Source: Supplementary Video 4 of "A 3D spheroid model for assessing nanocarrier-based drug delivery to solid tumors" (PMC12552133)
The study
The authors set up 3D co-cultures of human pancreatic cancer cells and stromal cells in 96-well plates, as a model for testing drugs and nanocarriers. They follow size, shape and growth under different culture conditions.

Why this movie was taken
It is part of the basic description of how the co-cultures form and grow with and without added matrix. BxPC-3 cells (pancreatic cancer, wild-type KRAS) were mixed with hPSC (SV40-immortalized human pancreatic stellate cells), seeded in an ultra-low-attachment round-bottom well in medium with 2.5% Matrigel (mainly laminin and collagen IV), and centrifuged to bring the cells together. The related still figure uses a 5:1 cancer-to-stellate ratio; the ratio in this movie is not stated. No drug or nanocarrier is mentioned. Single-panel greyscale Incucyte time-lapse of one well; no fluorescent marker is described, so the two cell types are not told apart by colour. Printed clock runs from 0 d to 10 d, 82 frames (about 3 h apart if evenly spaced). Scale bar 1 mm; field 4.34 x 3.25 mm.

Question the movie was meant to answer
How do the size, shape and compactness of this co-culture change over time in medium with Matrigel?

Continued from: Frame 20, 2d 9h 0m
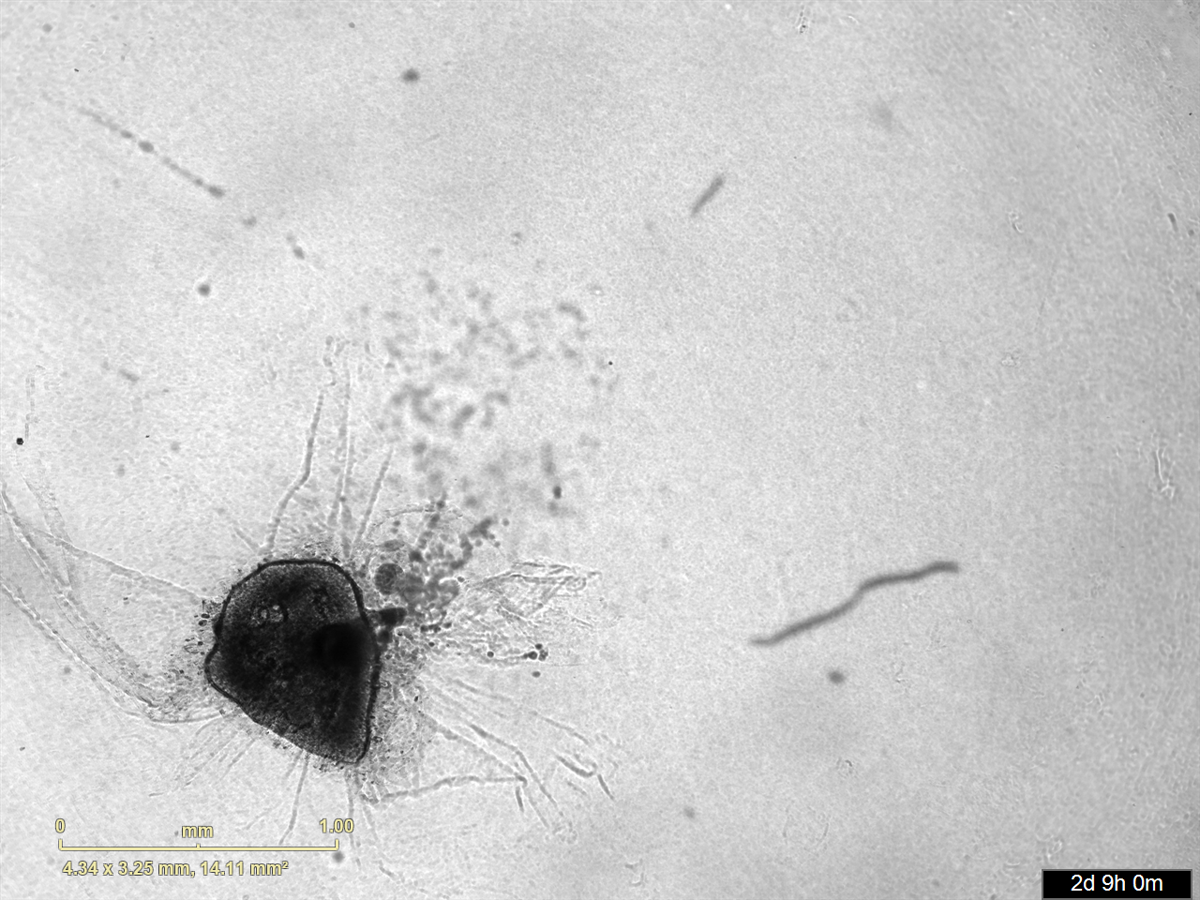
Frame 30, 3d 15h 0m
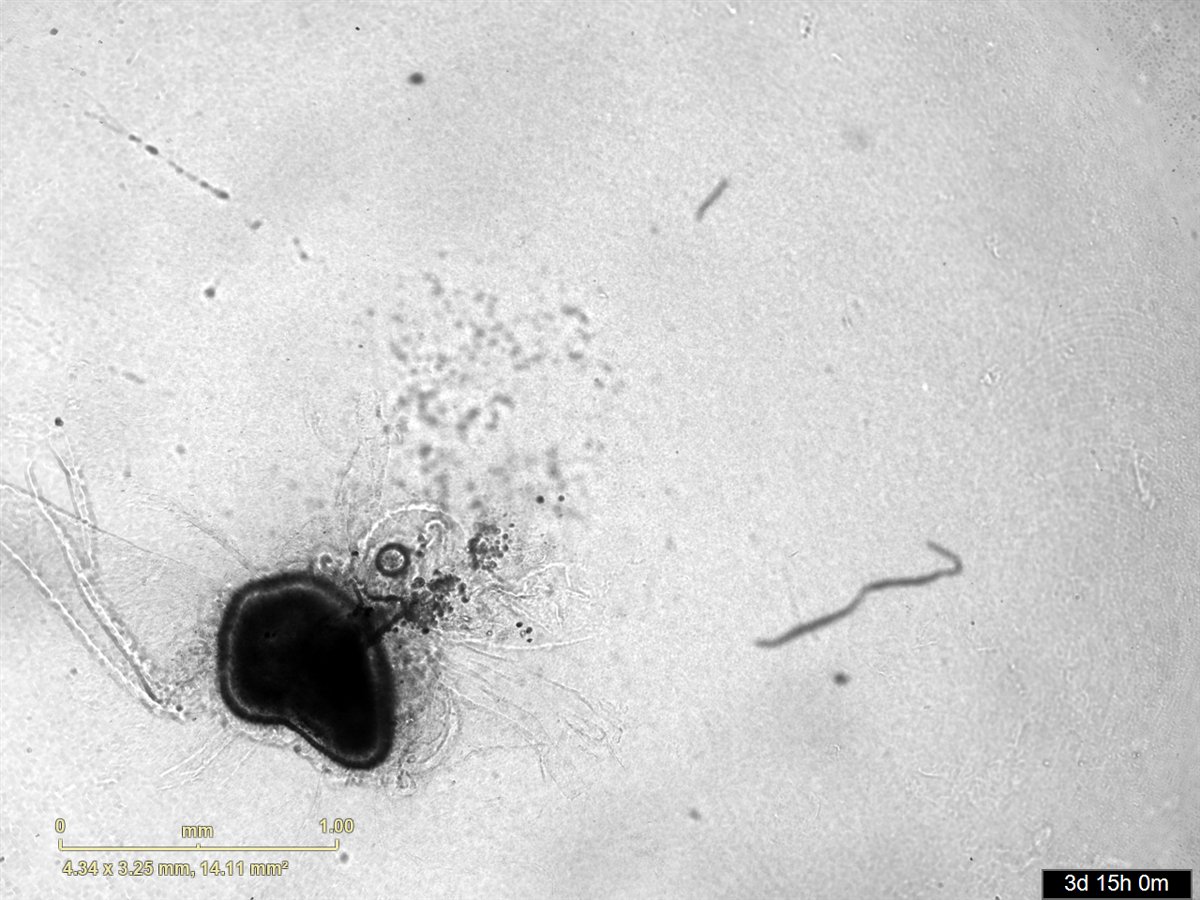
The aggregate is now thickening and rounding its corners rather than spreading, while the matrix beside it is still being shifted. The body stays near 0.63 by 0.71 mm, but the light patches inside it disappear and it turns almost opaque. Defocus darkens this frame, yet the loss persists when the rim is sharp, so cells are probably stacking deeper through proliferation, rearrangement or both; opacity alone does not show a dead core.

The straight lower-left edge I read as completed fusion did not last: it indents within about six hours and deepens into a notch, leaving a bean shape with a rounded lower lobe. Each lobe may be rounding under cortical tension, or growing unevenly against tethering matrix.

Corrected for image drift, the aggregate barely travels, yet matrix on its right flank moves about 0.1 mm. Dark flecks there go inward and up, and the lower-right strands slide up along the flank, mostly before 2d 21h, as the notch forms; afterwards they hardly move. Tension was therefore still being redistributed and may have helped to shape the notch. The outlying rounded cluster becomes a smooth microspheroid about 0.11 mm wide, showing that a few cells suffice for compaction. It remains separate, while the dark clump beside it stays joined to the rim by short stalks, not yet absorbed.

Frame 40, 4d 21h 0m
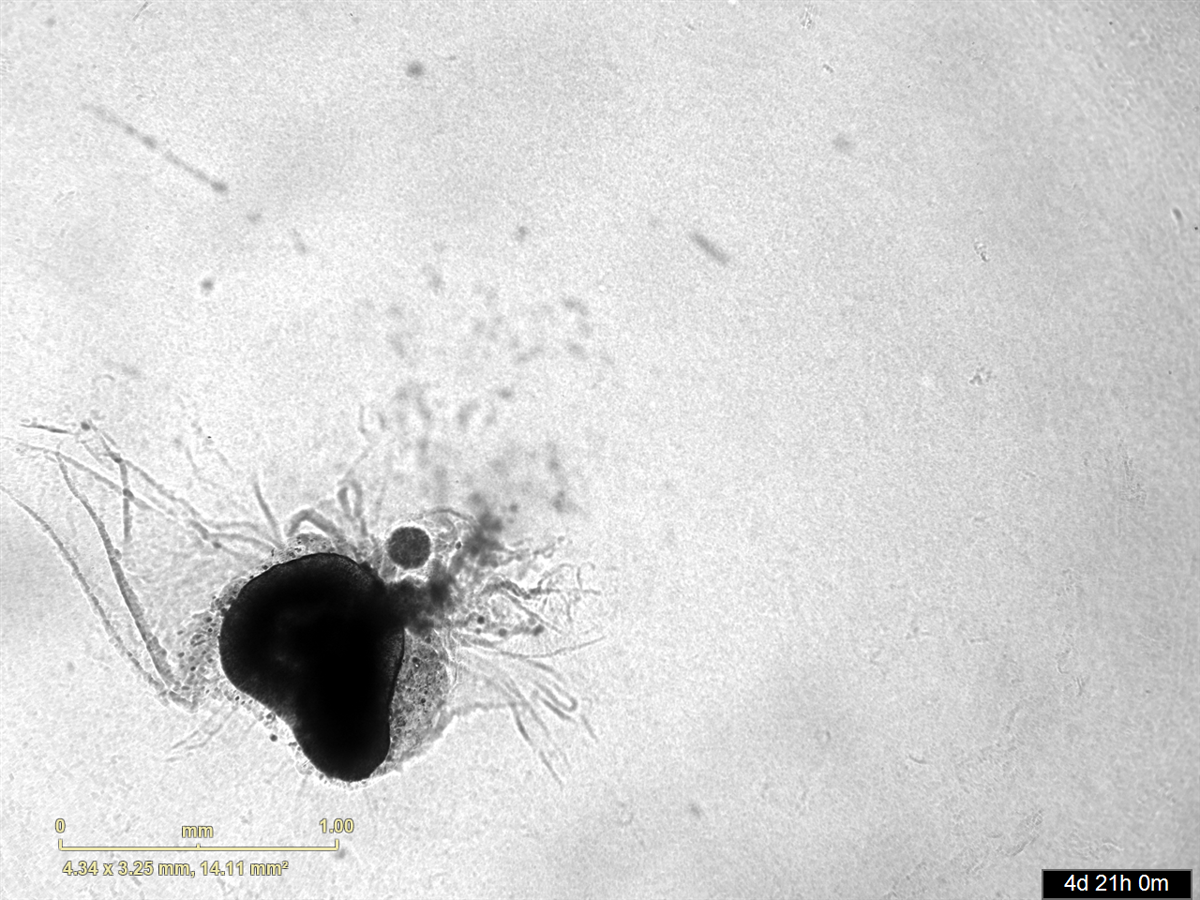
The aggregate has begun to swing to and fro between its tethers, and it enlarges without becoming rounder. Corrected for image drift, its upper edge rises roughly 0.1 mm by 3d 21h, drops 0.15–0.2 mm by 4d 9h and climbs back as far by 4d 18h, so the matrix is still loaded and the aggregate is not at rest. Between 3d 18h and 3d 21h the long loose fibre vanishes and a short one swings round, probably through medium exchange or handling. That may have jolted the tethers, but the rise had already begun and the second one follows a day later, so cell traction or slow elastic recoil probably takes part.

The dense body goes from about 0.63 by 0.71 mm to 0.67 by 0.82 mm, most of the gain being in the lower lobe, which bulges beyond the persistent notch. The nearby microspheroid supports proliferation: it widens from about 0.12 to 0.15 mm with no visible fusion, though sharper focus affects both outlines. Cadherin adhesion and cortical tension smooth each margin, but uneven growth or restraint by matrix probably preserves the lobes.

The right-hand clump's stalks open into a looped, translucent bridge as the body descends, and the body covers it again as it rises. The darker neck seen now is therefore partly overlap, not proof of recruitment. A granular pocket along the right flank probably holds shed cells or debris trapped by matrix.

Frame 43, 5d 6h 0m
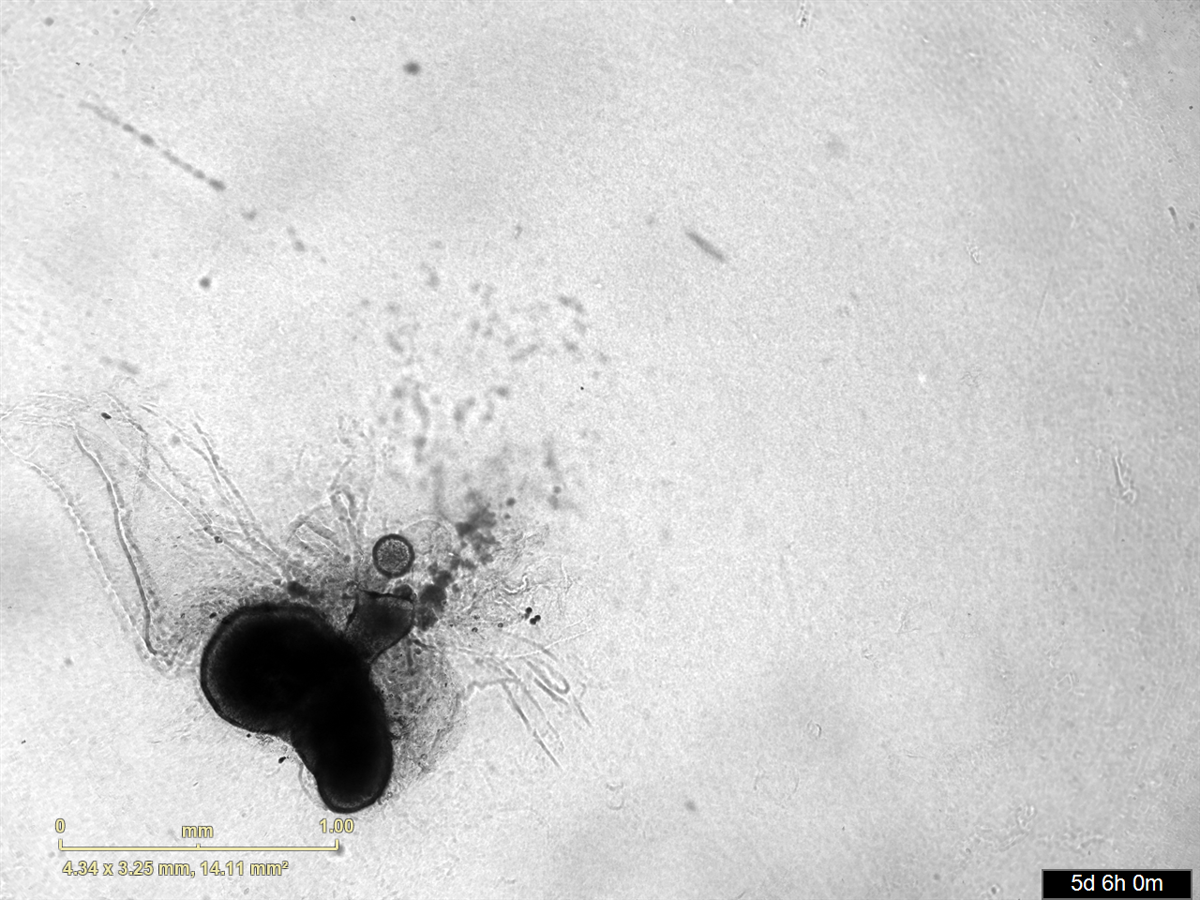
The aggregate swings down between its tethers again, about as far as it did at 4d 9h, so its balance of tension is still shifting. Corrected for drift, the body travels about 0.15 mm downward in nine hours, mostly after 5d 0h. The upper pleats now converge on a point just outside its rim, leaving granular material in the gap, and the bend in the left pleats shifts up by roughly 0.1 mm. Yielding or stretching of the upper attachments would explain both, though rolling or a stronger pull from below could contribute.

The right-hand clump looks more like a tethered neighbour than tissue being drawn in: it hardly moves while the translucent bridge, now about 0.2 mm long, is uncovered between it and the body. Its concave edges and pointed corners suggest a cohesive cell sheet under tension.

The body becomes a smoother two-lobed bean, probably by bending or turning, without clear enlargement. The microspheroid stays near 0.15 mm; its new ring is a focus effect.

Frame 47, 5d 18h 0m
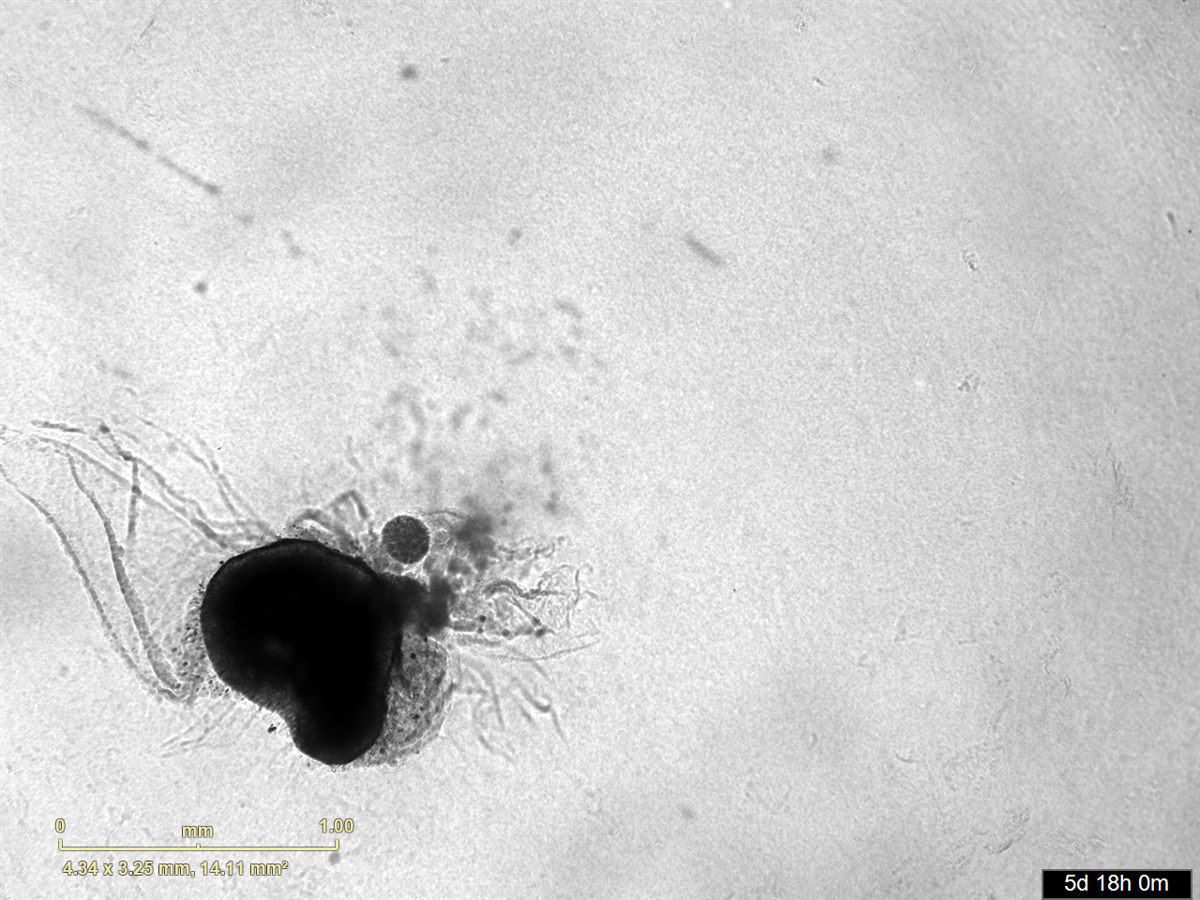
The aggregate swings back toward its upper attachments, which have stretched without failing. Corrected for drift, its body travels about 0.2 mm upward, mostly after 5d 9h, and closes the gap to the upper pleats; the bend in the left pleats moves back down by about 0.1 mm. New loose specks come into view at 5d 12h, so handling may have contributed, although focus shifts in the same frame. The continued movement afterward, and its resemblance to the earlier swings, point to renewed cell traction or slow elastic recoil.

The right-hand bridge shortens and darkens as the body approaches its nearly stationary outer clump, probably through slackening and overlap rather than completed recruitment.

The notch looks broader and shallower, and the projected area rises by perhaps a quarter. That is too fast for proliferation alone. The outline also filled out on the previous upward swing, by 4d 21h, and contracted as the body fell, so turning, flattening or overlap of the lobes probably accounts for most of it. The microspheroid, now about 0.17 mm wide, remains separate; its slight enlargement fits growth, but focus also changed.

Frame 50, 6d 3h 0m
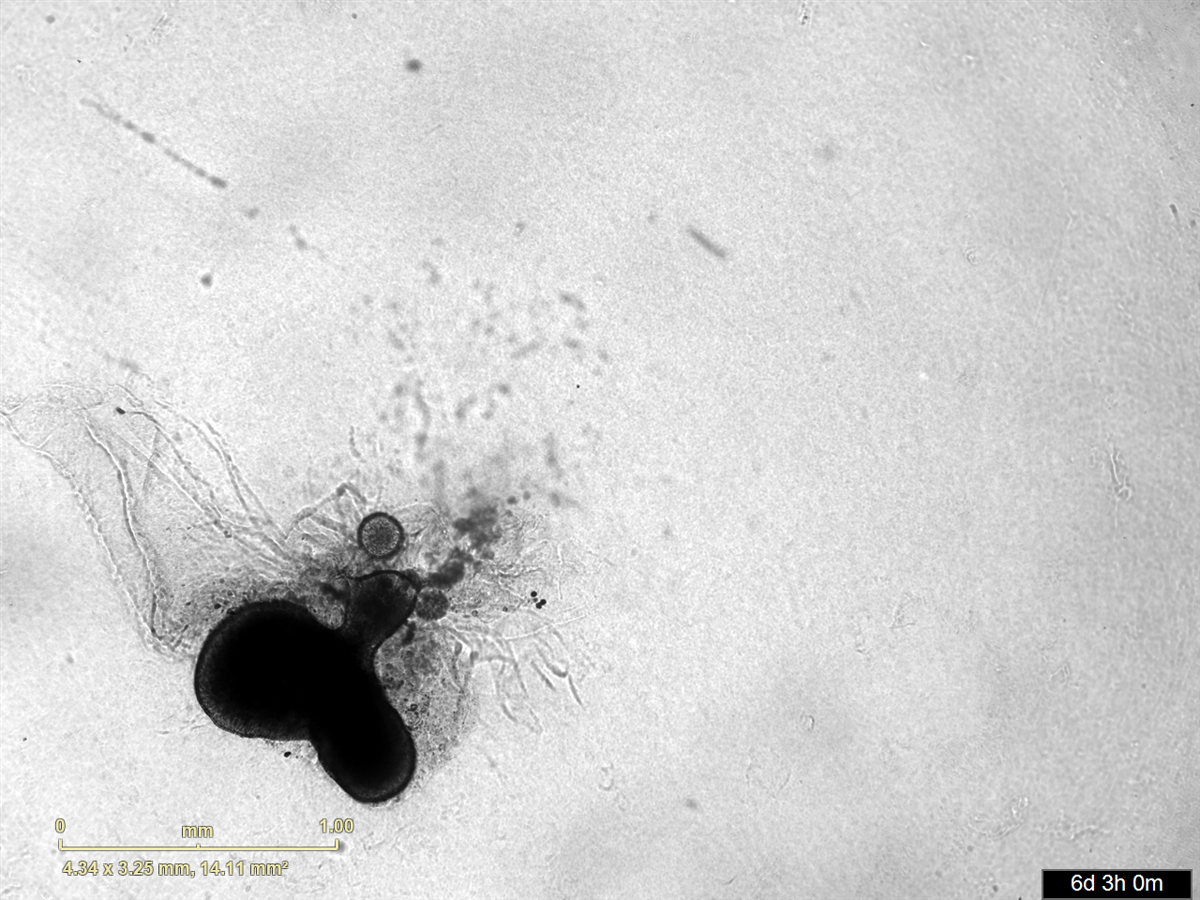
The aggregate is being drawn out again rather than rounding, which suggests that adhesion holds its lobes together without fusing them. Corrected for drift, its upper edge retreats about 0.25 mm downward, mostly after 5d 21h. Its lower lobe swings down and right, and the dense body becomes a longer bean, roughly 0.9 mm, with a deeper notch. Its projected area falls back as it does so, which supports turning or overlap as the source of the larger silhouette.

The translucent bridge is uncovered again and now forms a third lobe about 0.25 mm wide on the upper right. Its smooth margins and broad neck indicate cohesive tissue, while its pinned outer corners fit tension from the matrix. Beyond it, a small rounded cluster now stands apart, so full recruitment still has not occurred.

The left pleats' bend again shifts upward as the body descends, by about 0.15 mm, so yielding or reloading tethers probably guide this seesaw. The microspheroid moves about 0.1 mm left, perhaps carried by the same matrix, without clear growth.

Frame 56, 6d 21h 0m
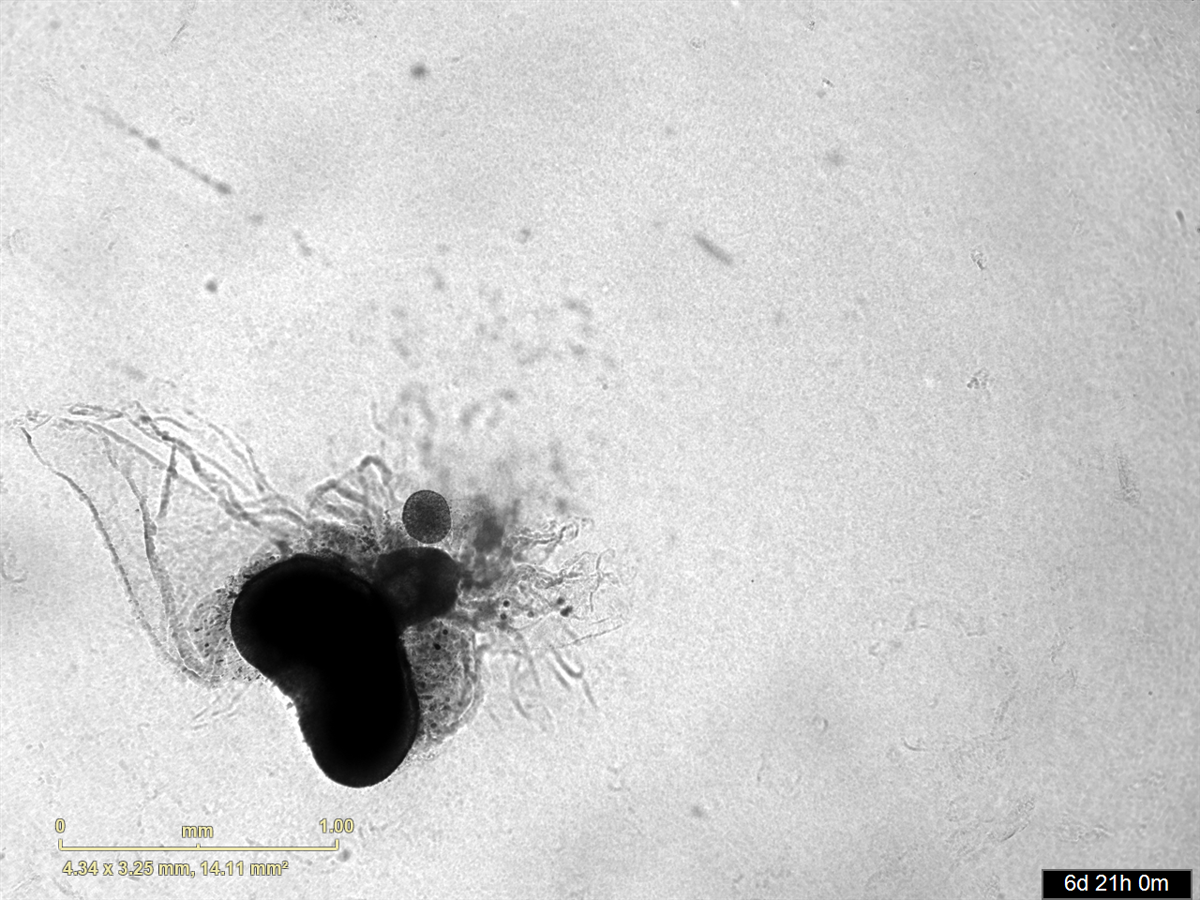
The aggregate is being pulled back toward its upper-right lobe, and that lobe is finally gathering in a neighbour. Corrected for drift, the body's upper edge rises about 0.2 mm, mostly after 6d 9h, while the lower tip swings slightly left, so the body turns as well as travels. The microspheroid and upper pleats shift up and right by about 0.15 mm, and the left pleats' bend swings back down. This concerted motion fits a connected, still-loaded matrix, with renewed cell traction or elastic recoil as possible drivers.

The translucent lobe advances onto the small rounded cluster. Separate rounded parts remain visible inside it at 6d 15h, but by 6d 21h they share one smooth contour, which suggests cadherin-mediated fusion, though overlap is possible. Its junction with the main body widens from roughly 0.13 to 0.25 mm, by fusion or overlap.

The bean's notch is shallower but persists at nearly unchanged length, so rounding stays incomplete. The microspheroid remains separate, near 0.17 mm, without clear growth.

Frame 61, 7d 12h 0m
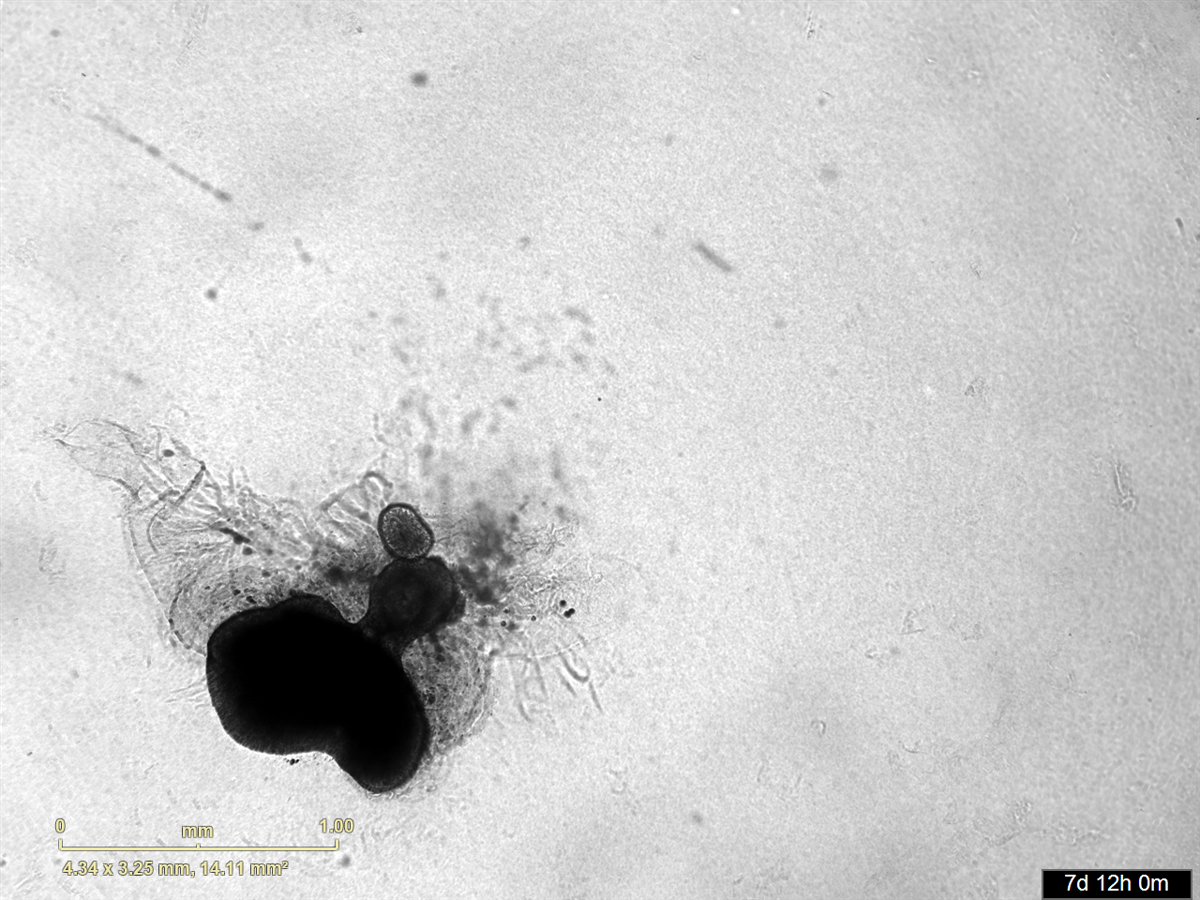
The aggregate's two lobes are again being worked independently: its larger, upper lobe swings steadily about 0.13 mm down and 0.1 mm left, after drift correction, while the lower tip hardly moves. The projected outline looks slightly fuller, but turning could explain that without growth, and the notch still marks incomplete merging.

The translucent lobe stays nearly still, so the retreating body exposes a concave neck about 0.15 mm wide. The wider junction I offered as fusion or overlap was therefore largely overlap, although the intact neck shows real cohesion, probably through cadherins. The microspheroid moves left, stretches into an oval and now touches this lobe; fusion is not evident. Its persistent dark rim and paler centre could mean a lumen is forming, but focus could produce the same look.

On the left, the taut pleats crumple into fine wrinkles, and after 7d 9h their far end moves in by about 0.1 mm. That anchorage is probably yielding to cell traction or releasing stored tension. Dark granules, probably dead cells or debris, become visible in the matrix beside the retreating rim.

